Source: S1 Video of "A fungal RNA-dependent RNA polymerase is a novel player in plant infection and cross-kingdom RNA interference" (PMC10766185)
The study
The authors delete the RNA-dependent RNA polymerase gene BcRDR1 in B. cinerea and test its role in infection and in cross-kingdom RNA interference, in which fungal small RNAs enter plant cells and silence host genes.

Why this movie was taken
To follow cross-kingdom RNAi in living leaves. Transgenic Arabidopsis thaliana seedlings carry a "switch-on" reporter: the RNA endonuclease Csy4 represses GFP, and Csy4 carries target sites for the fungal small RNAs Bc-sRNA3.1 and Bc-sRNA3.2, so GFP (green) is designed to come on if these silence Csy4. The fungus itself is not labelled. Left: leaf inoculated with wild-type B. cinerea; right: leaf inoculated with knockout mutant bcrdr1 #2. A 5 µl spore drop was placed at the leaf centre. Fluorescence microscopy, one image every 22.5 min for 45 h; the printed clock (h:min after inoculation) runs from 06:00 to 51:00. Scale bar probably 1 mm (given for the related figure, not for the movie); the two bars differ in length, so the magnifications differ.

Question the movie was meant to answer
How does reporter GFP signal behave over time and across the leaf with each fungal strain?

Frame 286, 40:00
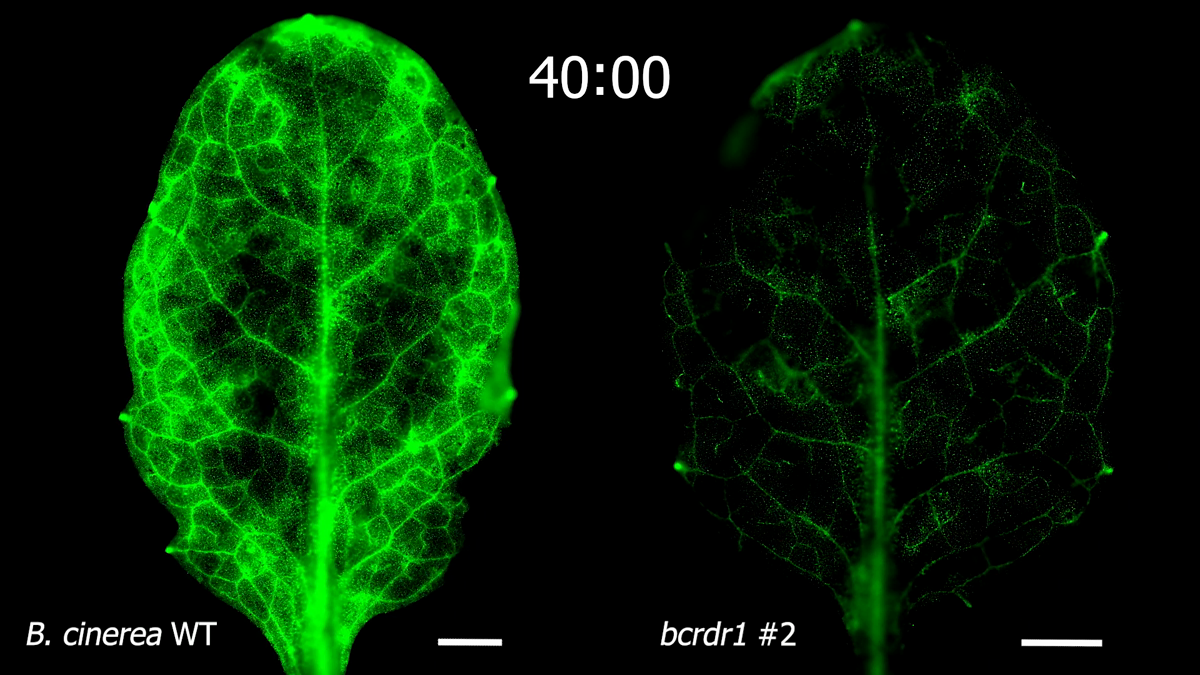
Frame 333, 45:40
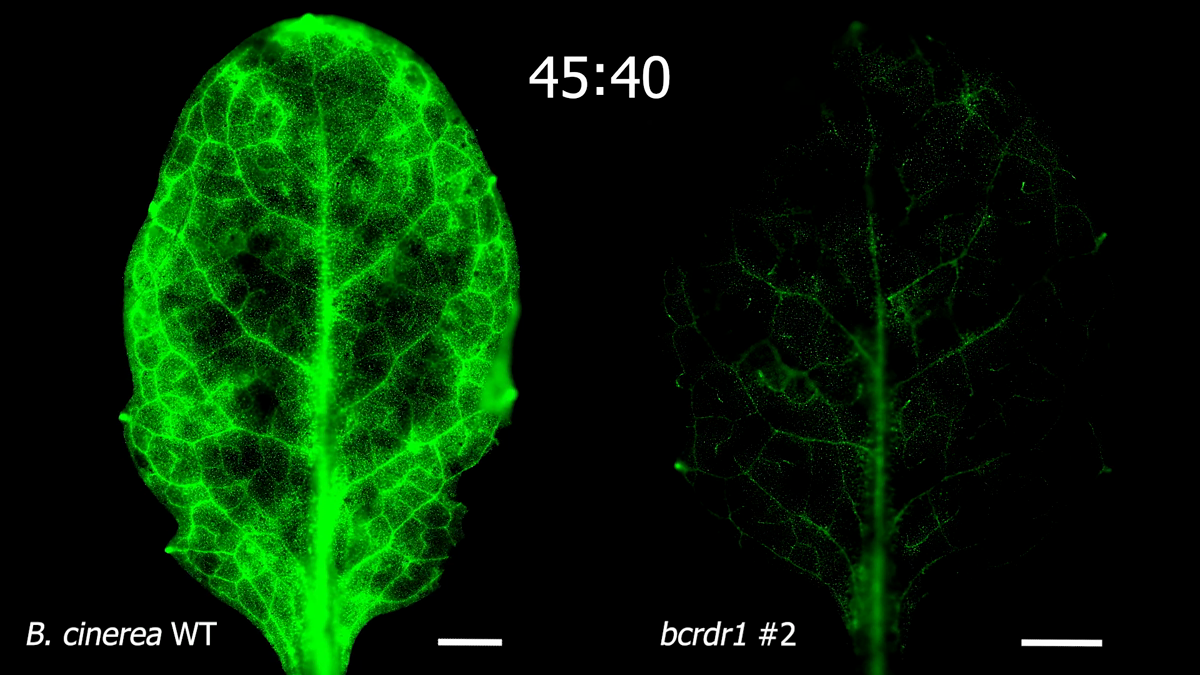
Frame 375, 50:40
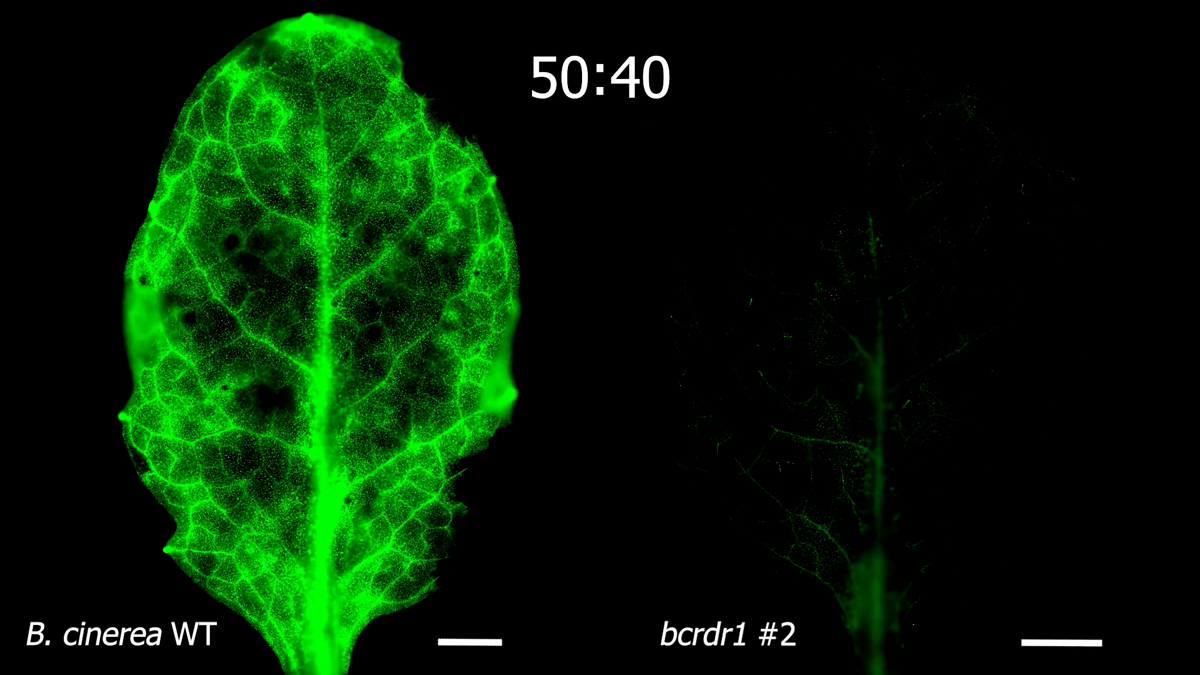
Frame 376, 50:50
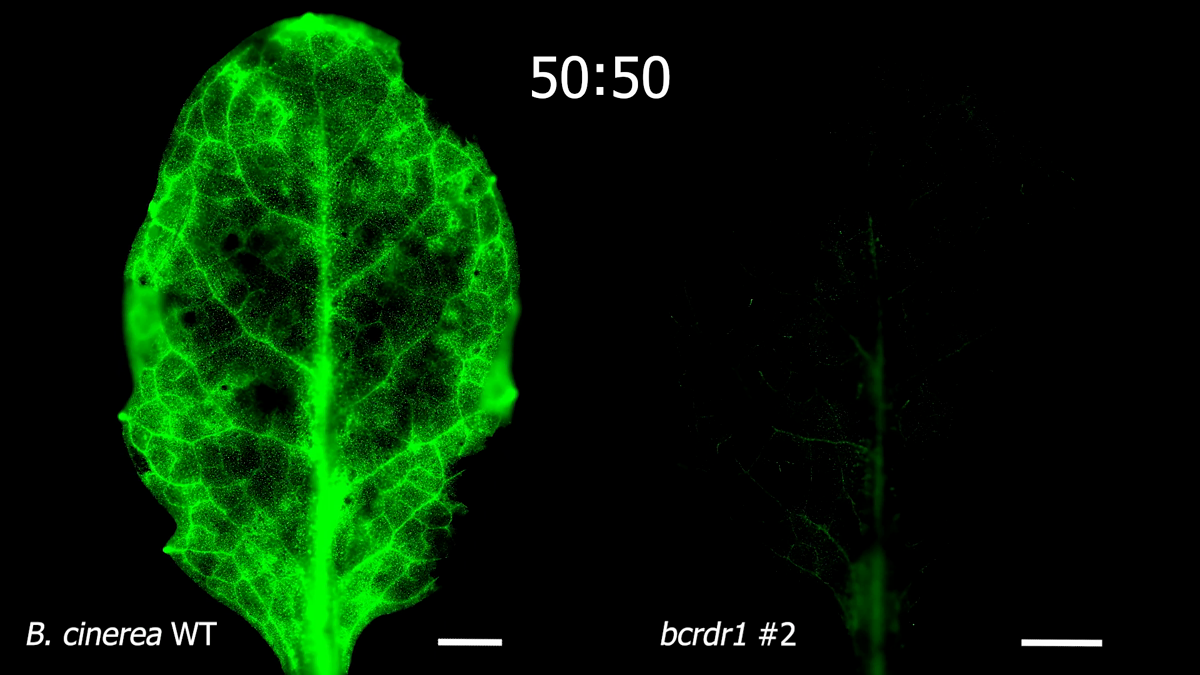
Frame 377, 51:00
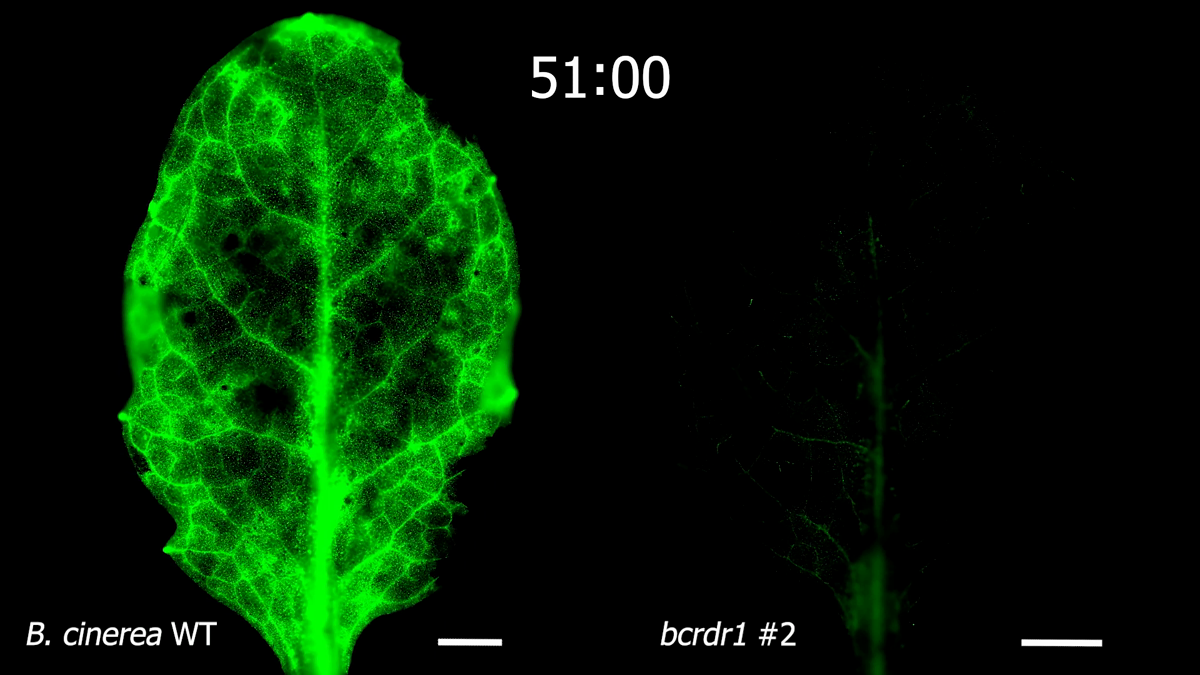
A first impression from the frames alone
The leaf with the mutant fungus goes dark more completely than the leaf with the wild type. Seen: after about 40 h the bcrdr1 leaf loses its tip, then the lower margin on one side, then the veins and puncta on that side. By 51:00 only a faint midrib, vein fragments and a hazy base remain, below the 06:00 baseline. The wild-type-infected leaf keeps nearly all its tissue bright. The last vein fragments still look narrow, so whole-leaf defocus is a poor sole explanation. Known: reporter repression by Csy4 would not by itself remove vascular autofluorescence. Inference: the leaf may be dying, drying, acidifying or being covered, which would separate tissue damage from reporter activation. If it is killing by the fungus, slow mutant infection explains the weak reporter less well. A leaf drying for unrelated reasons remains plausible.

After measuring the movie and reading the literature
Leaf fading is real, but not mutant-specific
One leaf carrying the mutant fungus does go dark after about 40 hours, lower right side first, but two water-treated control leaves also lose signal by 42 hours and a second leaf with the normal fungus goes darker than its mutant partner, so the fading cannot be credited to the mutant.

What cannot be tested comes first: this is one leaf per strain, without bright field, viability, pH or fungal DNA, and no mock leaf is shown after 42 h. The cause of the fading is therefore inferred.

The fading itself is real. The bcrdr1 leaf roughly doubles its weak green signal, then falls to about 10% of its 40 h level and 18% of its 06:00 level. By the end 454 of 461 tiles are below half their peak, against 22 of 494 in the wild-type-infected leaf. Loss is regional: the blurred tip flap and lower right go first (39-44 h), the lower midrib and base last (48-51 h). It is not a tidy edge-to-midrib front: the gradient is strong in the lower right, moderate on the left and absent in the upper right.

In the lower right, texture stays fine as it dims, unlike simulated blur or a patch of the other leaf that really defocuses. Near the midrib and base, texture coarsens, so some defocus there remains possible. Clipped blacks exaggerate the final darkness, and fainter spots cross half slightly earlier.

The strain contrast does not hold. In 2 of 2 published water-treated leaves signal returns to about its 6 h level by 42 h (Fig 4C, S10), although one of them also looks blurred. This largely meets the first reader's own refutation test for a fungal cause. In the one independent pair the order is reversed: the wild-type leaf opens dark holes from 30 h and is mostly dark by 42 h, while the mutant leaf has just begun to lose patches. Even here the wild-type leaf loses a patch at its upper right.

The likeliest reading is late loss of the reporter's background GFP as tissue deteriorates. Infected non-reporter tissue clears in bright field and a stained zone in another leaf lacks GFP. Against the fungus as the cause stand the mock leaves and the mutant's small lesions; against a general edge-first process stands the S10 wild-type hole at the midrib. GFP protein and mRNA were steady to 42 h, before most of this loss.

Fig 4C already plots the fall below zero; the passages read do not discuss it. Scoring Botrytis-killed cells by lost fluorescence is known (PMC8923502). Only the regional order in one leaf is left as new. The useful caution is that late whole-leaf values in this assay can mix reporter activation with signal loss.

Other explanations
1) Defocus or sinking as main cause, about 12%. Against: lower-right texture does not broaden. For: midrib and base coarsen, the tip flap is blurred throughout. A haze-removing step in the Thunder system is possible but not stated; simulated blur with offset subtraction still broadens features.
2) Reporter shut-off and turnover, about 10%. Does not by itself predict one side fading hours earlier; nothing was measured after 42 hpi.
3) Photobleaching as main cause, about 5%. Signal rose from about 10 to 25 h under the same imaging and loss is regional.
4) Acid quenching or a fungal mat covering the leaf, about 8% together: untested; neither explains the fading of water-treated leaves.
5) Display clipping exaggerates the end state but does not create a 90% fall from 40 h.
6) Specific faster killing by bcrdr1 than by WT, about 5% (cuts across the list): the one independent pair shows the reverse at 42 hpi.

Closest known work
Nearest: PMC10766185 (source, opened), which plots the same leaf's fall below baseline and the mock fall. Left as new: only the regional order of loss in this one leaf.
PMC8923502 (opened, searched passages): B. cinerea killing of Phaseolus cells scored by loss of red autofluorescence; same logic, different fluorophore and host, no time-lapse.
PMC10952648 (opened, searched passages): micro-necrotic B. cinerea-infected lettuce cells become green-autofluorescent, opposite in sign.
PMC2442066 (opened, searched passages): dye test for dead plant cells usable with GFP; no infection.
PMC6100089, PMC7297541 (search results only, not opened): GFP as viability readout in animal cells; Csy4/GUS reporter.

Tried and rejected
Rejected: drift; defocus as the cause in the lower right, but not excluded near the midrib and base; narrow veins as proof of focus, since clipping also narrows them (FWHM 5 to 3 px); a general margin-to-midrib front (weak overall, absent in upper right; not shared by the S10 WT and water leaves); strain specificity. My first statement that order is independent of brightness was too strong: a small dependence remains. The first leaf mask was cut by the box and was replaced. The reader's premise that the veins are autofluorescent is weak: S11 shows almost no vein signal, though display scale is not stated to match. The movie's WT leaf is not spared: its upper-right patch falls from 110 to 38 between frames 320 and 377.

